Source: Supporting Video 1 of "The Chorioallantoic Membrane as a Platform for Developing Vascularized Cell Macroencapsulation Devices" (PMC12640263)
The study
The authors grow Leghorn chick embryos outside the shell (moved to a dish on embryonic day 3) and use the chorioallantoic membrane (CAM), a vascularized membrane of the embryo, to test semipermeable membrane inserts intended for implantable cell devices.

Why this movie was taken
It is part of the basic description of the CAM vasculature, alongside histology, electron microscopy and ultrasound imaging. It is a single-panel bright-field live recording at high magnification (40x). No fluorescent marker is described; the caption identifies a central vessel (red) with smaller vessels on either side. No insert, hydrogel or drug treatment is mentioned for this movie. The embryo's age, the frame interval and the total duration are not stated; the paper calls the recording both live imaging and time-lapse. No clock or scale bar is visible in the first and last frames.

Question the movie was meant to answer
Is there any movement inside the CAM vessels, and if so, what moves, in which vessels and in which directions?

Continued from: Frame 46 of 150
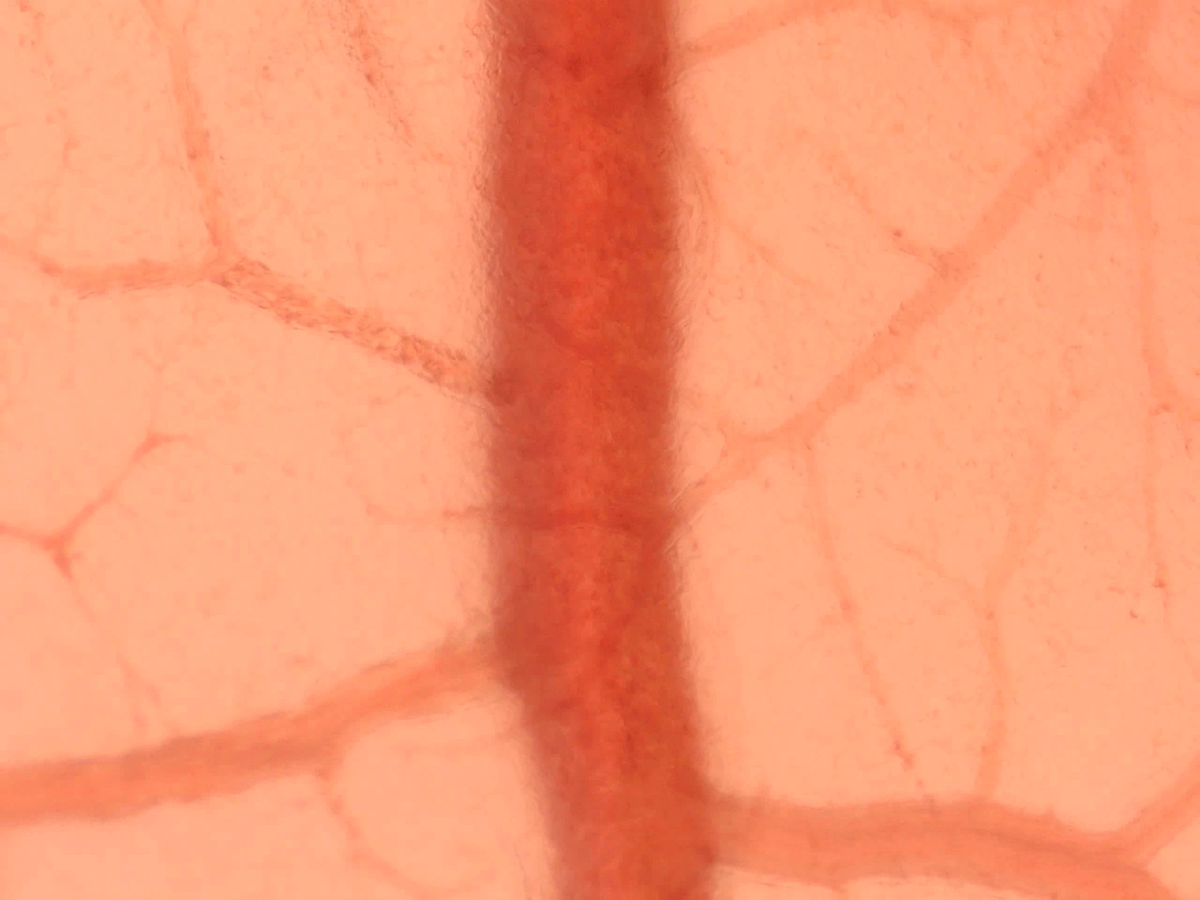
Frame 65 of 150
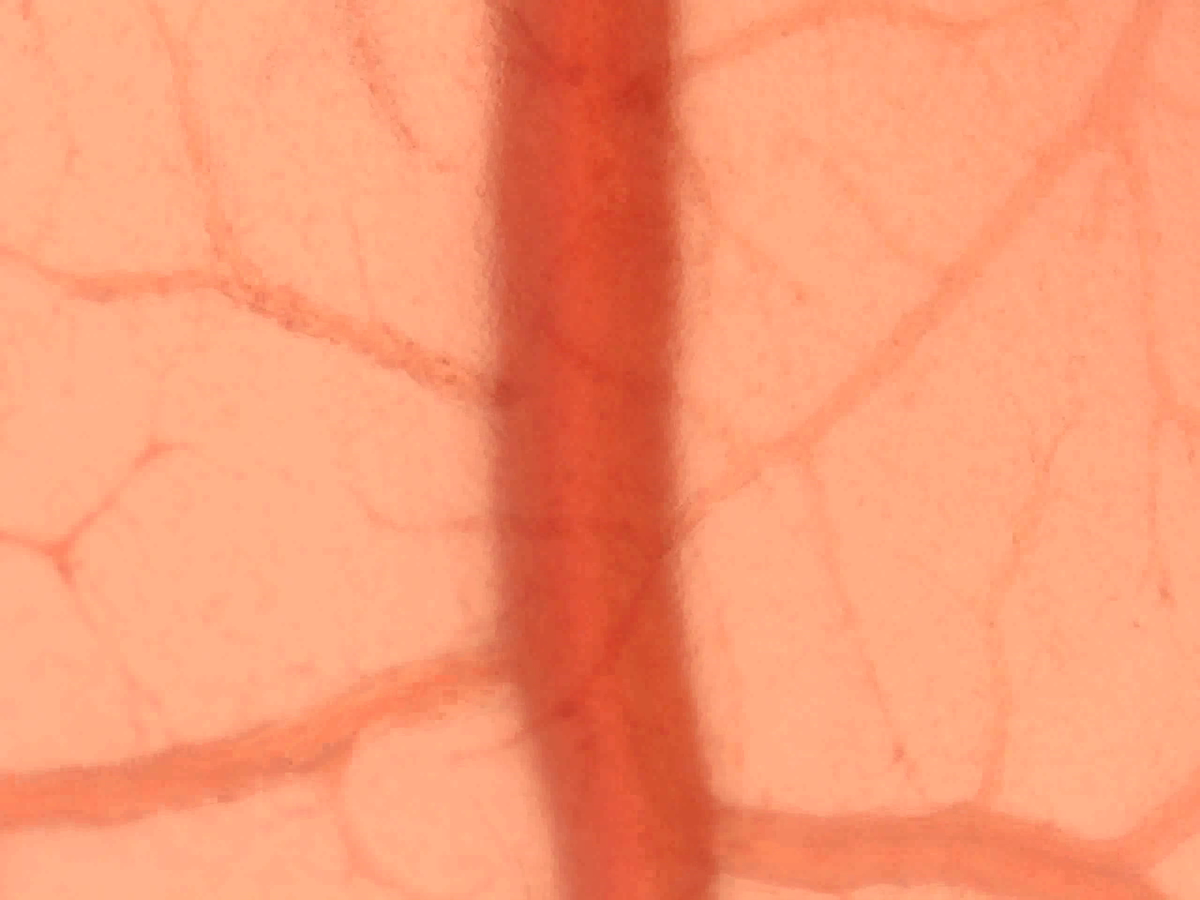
The trunk's blood repeats its pulse within a fixed wall. The pale central stream is lost below the lower flank junction around 48, 54 and 59, keeping the spacing of about six and a half frames, then ends broad past the junction. At 60 the darker blood has moved above the junction while a pale streak is already back below it, as expected of a front travelling from the lower end toward the upper flank branch. Upper flank erythrocytes move toward the trunk between these moments and stall near them, and those in its small tributary again step backward at 52 and 53.

The clearest gain is anatomical. A fine vessel runs from where the long oblique vessel meets the trunk's edge, across the trunk, and emerges as a twig beside the lower flank branch. The oblique vessel therefore probably crosses the trunk at another depth rather than simply joining it, although a connection at the edge remains possible.

The transverse crossing vessel alternates between beaded and smooth, probably as erythrocytes pass, though sharpness contributes. Its texture shifts, on balance, away from the oblique vessel toward its end on the other flank. Trunk width is unchanged.

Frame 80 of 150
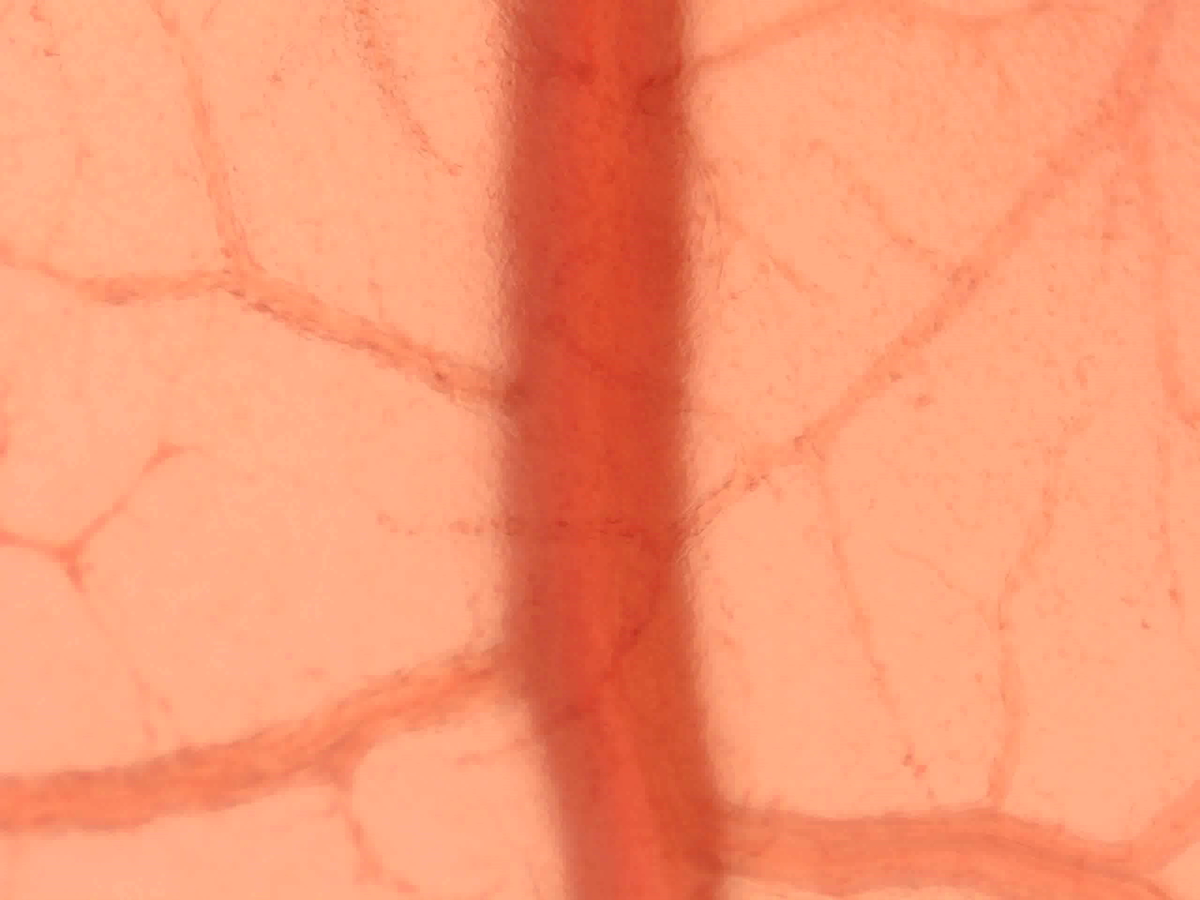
Erythrocytes in the upper flank branch keep moving toward the trunk in pulses. Coarse dark grains separated by pale gaps fill its final stretch around frames 70 to 73, when the cells are nearly stationary at the end of that spell; from 73 on they advance again, by about a fifth of the branch's width per frame, and the column looks smoother. Slowing therefore explains much of this grain, although uneven packing is also visible because a pale plasma gap travels along the branch toward the trunk with the cells. The oblique vessel opposite stays smooth meanwhile, so a general sharpening is a poorer explanation.

The trunk's pale central stream is lost below the lower flank junction around 67, 74 and 79 and returns between, keeping the earlier spacing. Branch stalls fall at 65, 72 and 78, one or two frames before each loss.

At the end, the transverse crossing vessel is beaded again, and its dark grains continue beyond the trunk's edge. This suits erythrocytes or small clusters in a very narrow vessel passing over or under the trunk. The oblique vessel is also beaded near the trunk, but surrounding tissue sharpens too. Trunk width shows no clear vasomotor change.

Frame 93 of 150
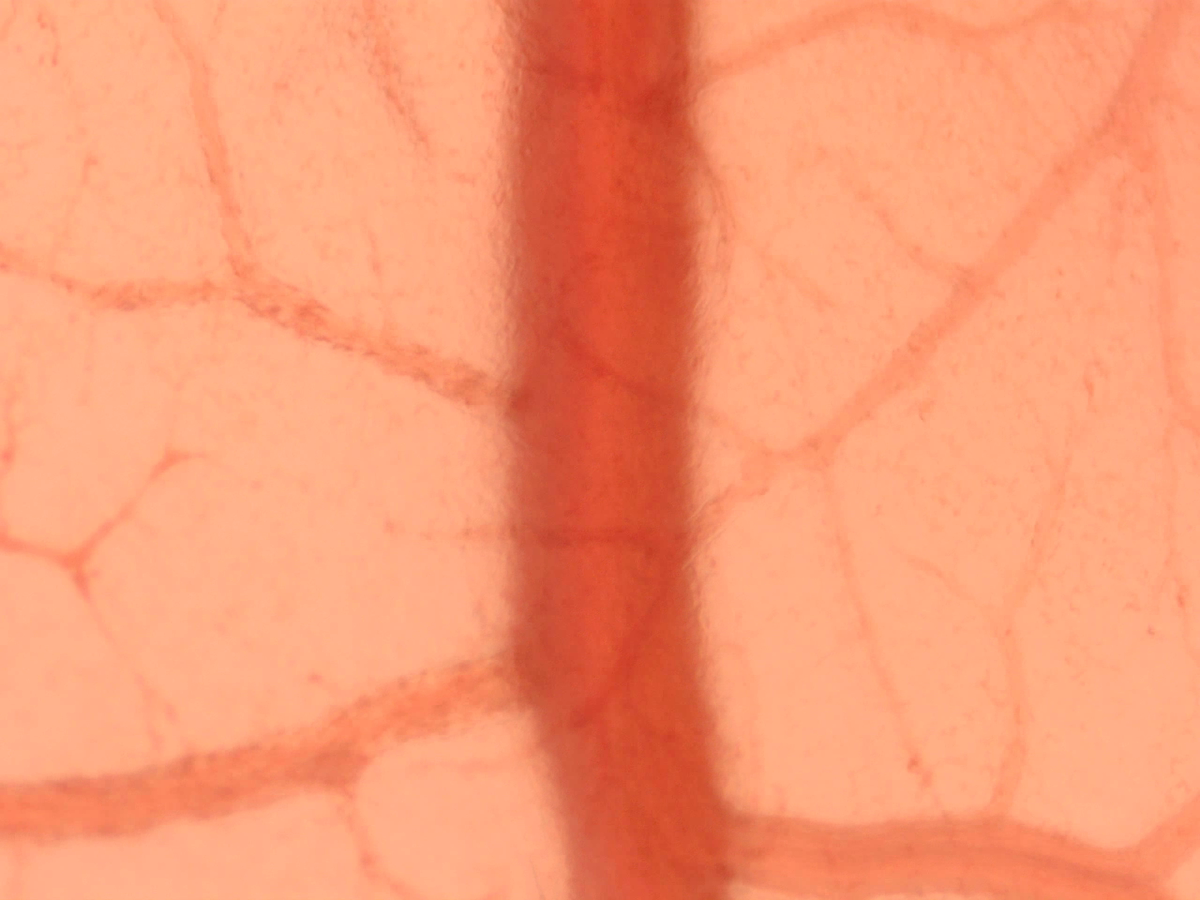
Blood in the flank branches and the adjoining trunk changes together again. Around frames 87 and 93 the trunk's pale central stream is largely lost below the lower junction; at 84 and 89 it is present. The six-frame spacing matches all earlier losses, which supports the rhythm. The oblique vessel stays smooth at both losses, so general sharpening explains the branch grains poorly.

My earlier notes treated grain mainly as cell packing, but speed matters as much: slow erythrocytes resolve as grains, whereas faster ones blur into streaks. Erythrocytes in the upper flank branch run toward the trunk from 82, stop at 85 and surge on at 87 and 88. In its small tributary they step backward at 85 and 86 and again at 92. The lower flank branch also moves toward the trunk at 87 and 88, and may reverse briefly just before. The branches therefore slow recurrently, as in pulsatile flow, just ahead of each loss in the trunk.

The upper flank branch is coarse at 91 while the lower is smooth, so texture need not vary in step in every branch. The branches feed the trunk, so it is probably a vein. Trunk width holds.

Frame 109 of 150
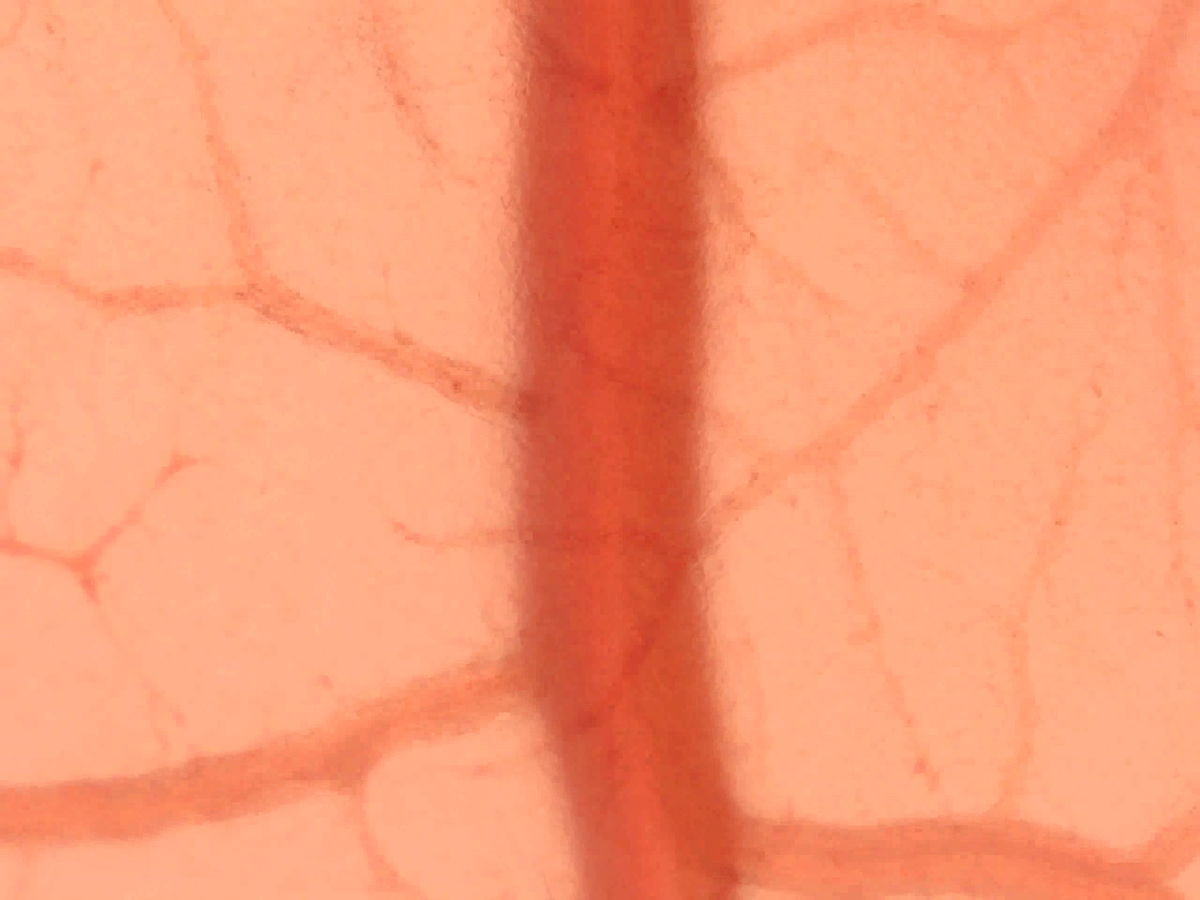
The trunk's pulse of darker blood can be watched travelling. At 93 the lower end is dark and the pale stream is intact above; at 94 the stretch above the junction is dark while pale blood returns below; by 95 the stream is continuous. Blood thus moves from the lower end toward the upper flank branch. Further losses come at 99 and around 106. In the upper flank branch a dark cluster of erythrocytes travels toward the trunk from 92 to 96, and the cells stall at 98 and at 104 to 105, just before each loss. That lag explains why at 104 the lower flank branch is grainy while the stream still runs past the junction, and at 106 the branch is smooth while the stream is lost.

The transverse crossing vessel and the adjoining end of the oblique vessel are beaded at 96 and 101, when the flank branches are smoother. This alternation keeps the pulse's rhythm. Surrounding tissue sharpens with them, though less, so the pulse probably also moves the membrane through focus.

The texture of the oblique vessel shifts, on balance, toward the trunk, and that of the crossing vessel onward to its far end. They may be an arteriole and its branch crossing the vein at another depth. The trunk's wall is essentially unchanged.

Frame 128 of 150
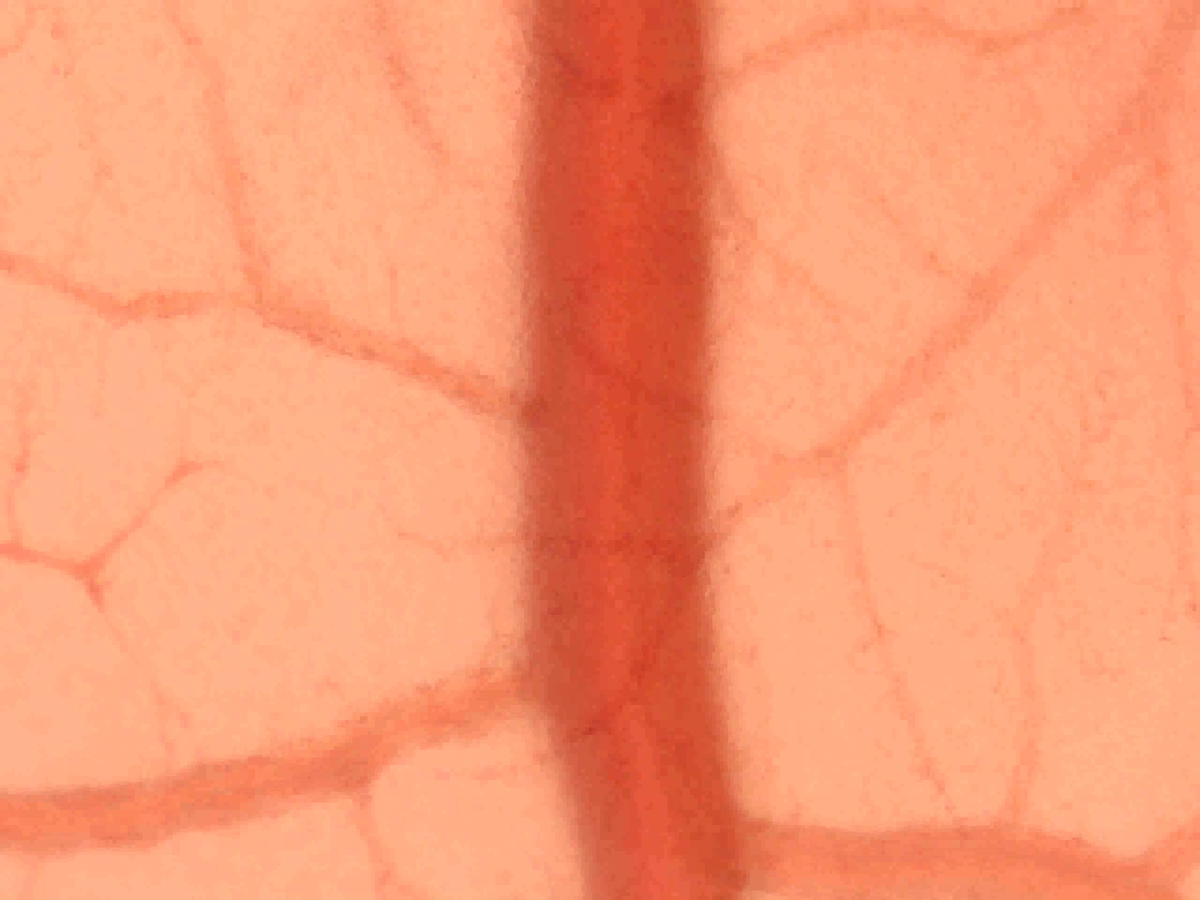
The trunk's blood keeps its rhythm within an unchanged wall. At 112 the stretch below the lower flank junction is dark and mottled while the stream persists above; by 114 the stream is back below. It weakens again at 119 and is lost at 126, returning within one or two frames and ending broad. These losses fall six to seven frames apart, as before, so the pulse is lasting.

Erythrocytes in the upper flank branch travel toward the trunk from 112 to 117 at about a quarter of the branch's width per frame, stall at 118, and are slow again at 124 to 126, just before the next losses. They are coarse at 112 while the oblique vessel is smooth, yet at 122 both are grainy and the transverse crossing vessel is beaded. By 128 the crossing vessel is beaded again and the lower branch mottled, so the alternation between the two sets is not strict in every frame. Tissue sharpens with the grains at 122, favouring focus or compression there.

The flank branches still drain toward the trunk, which supports reading it as a vein.

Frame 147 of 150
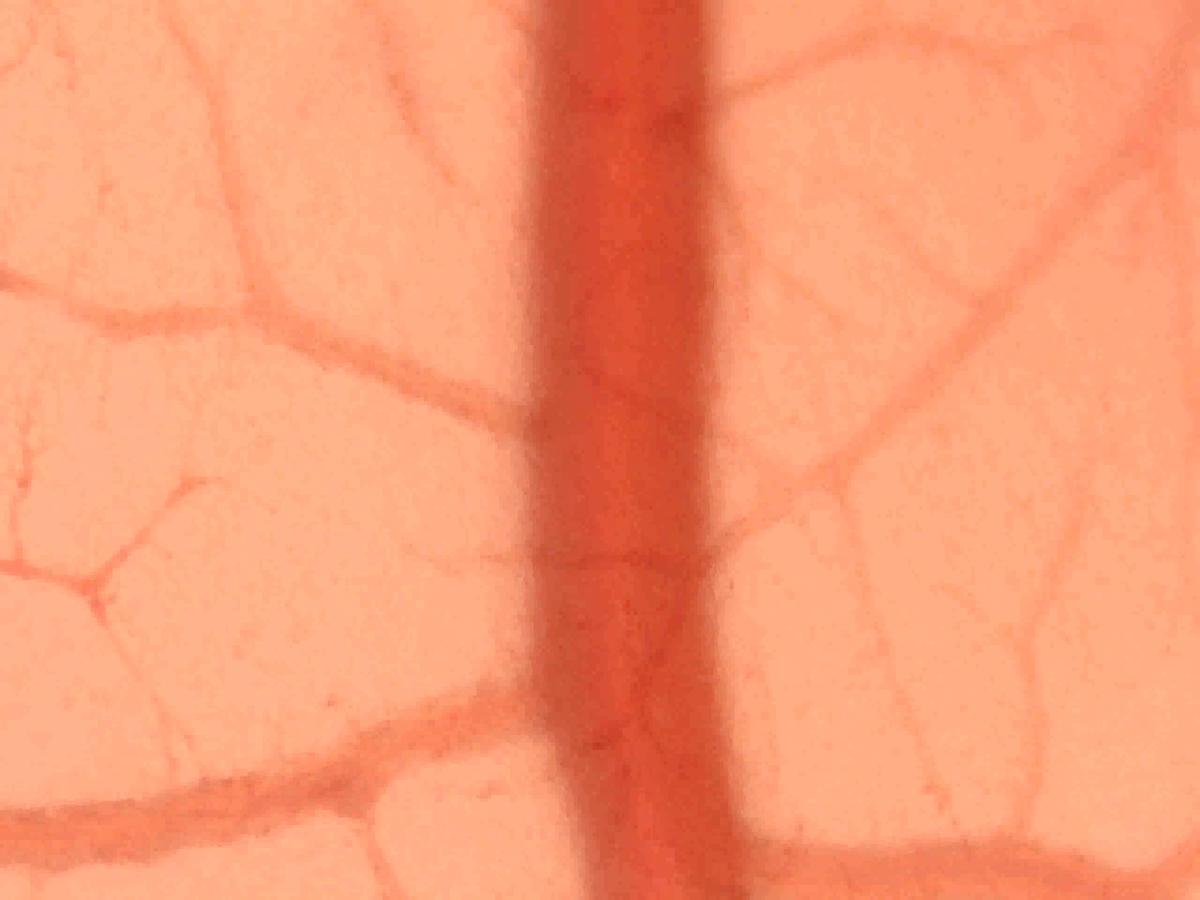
The trunk's blood is still pulsing: the pale central stream is lost below the lower flank junction at 131, begins returning by 134 and is clear at 137, then is lost again at 139 and at 146, and is recovering by 147. The six- to seven-frame spacing therefore holds, and the stream seen at 137 falls between two losses.

In the upper flank branch the erythrocyte texture still shifts toward the trunk in each step, but far less than earlier, usually by no more than a tenth of the branch's width. The branch also goes from granular to nearly smooth by 147. Flow may have slowed, but fading detail in the branch would make the movement look smaller too, so I cannot tell which. The transverse crossing vessel likewise goes from beaded through 141 to a continuous thin line.

The crossing vessel's darkest patch stays near the trunk edge by the oblique vessel from 131 to 141 instead of advancing along it. I earlier read such beads as passing erythrocytes; this one could equally be slow or stalled cells, or a fixed overlap of vessels. The trunk's width holds.

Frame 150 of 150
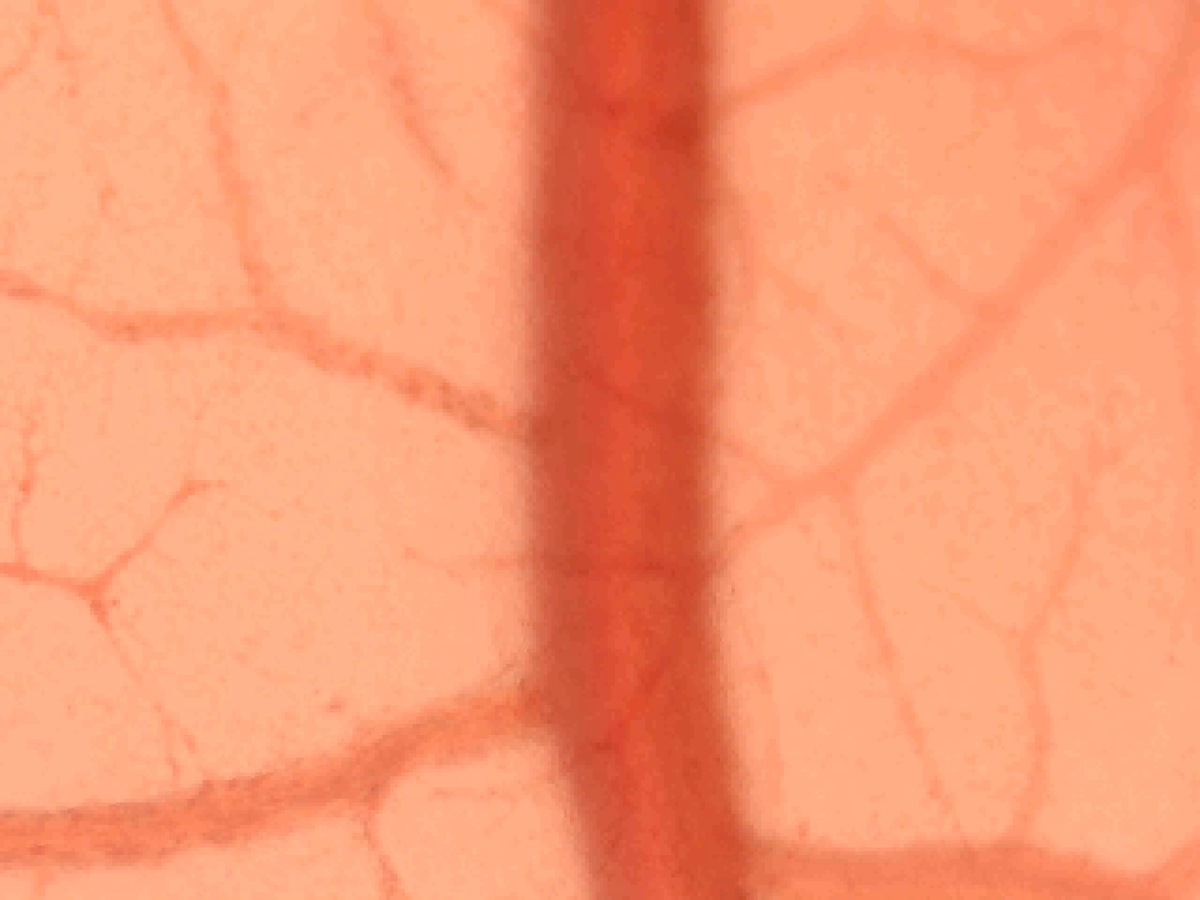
Erythrocytes in the upper flank branch may be slowing again: the branch is nearly smooth from 147 to 149, then looks coarser near the trunk at 150, about when the next stall would be due. The oblique vessel opposite stays smooth, but the whole image refreshes and the bed jumps in this one step, so this single frame is weak evidence.

The last frame also clarifies the anatomy. A fine vessel crossing the trunk beside the upper flank branch continues past the trunk's edge and appears to meet the oblique vessel near its fork. With the lower crossing vessels, this supports a separate network passing over or under the trunk. Since texture in the oblique vessel and the transverse crossing vessel shifted away from the flank drainage, it may be arterial, though that is less certain than the venous side.

The trunk's pale central stream persists past the lower junction, and trunk width holds. Across the movie, erythrocytes in the flank branches moved toward the trunk in pulses, and each pulse of darker blood travelled along the trunk from its lower end toward the upper flank branch. The trunk is therefore a collecting vessel, probably a vein.

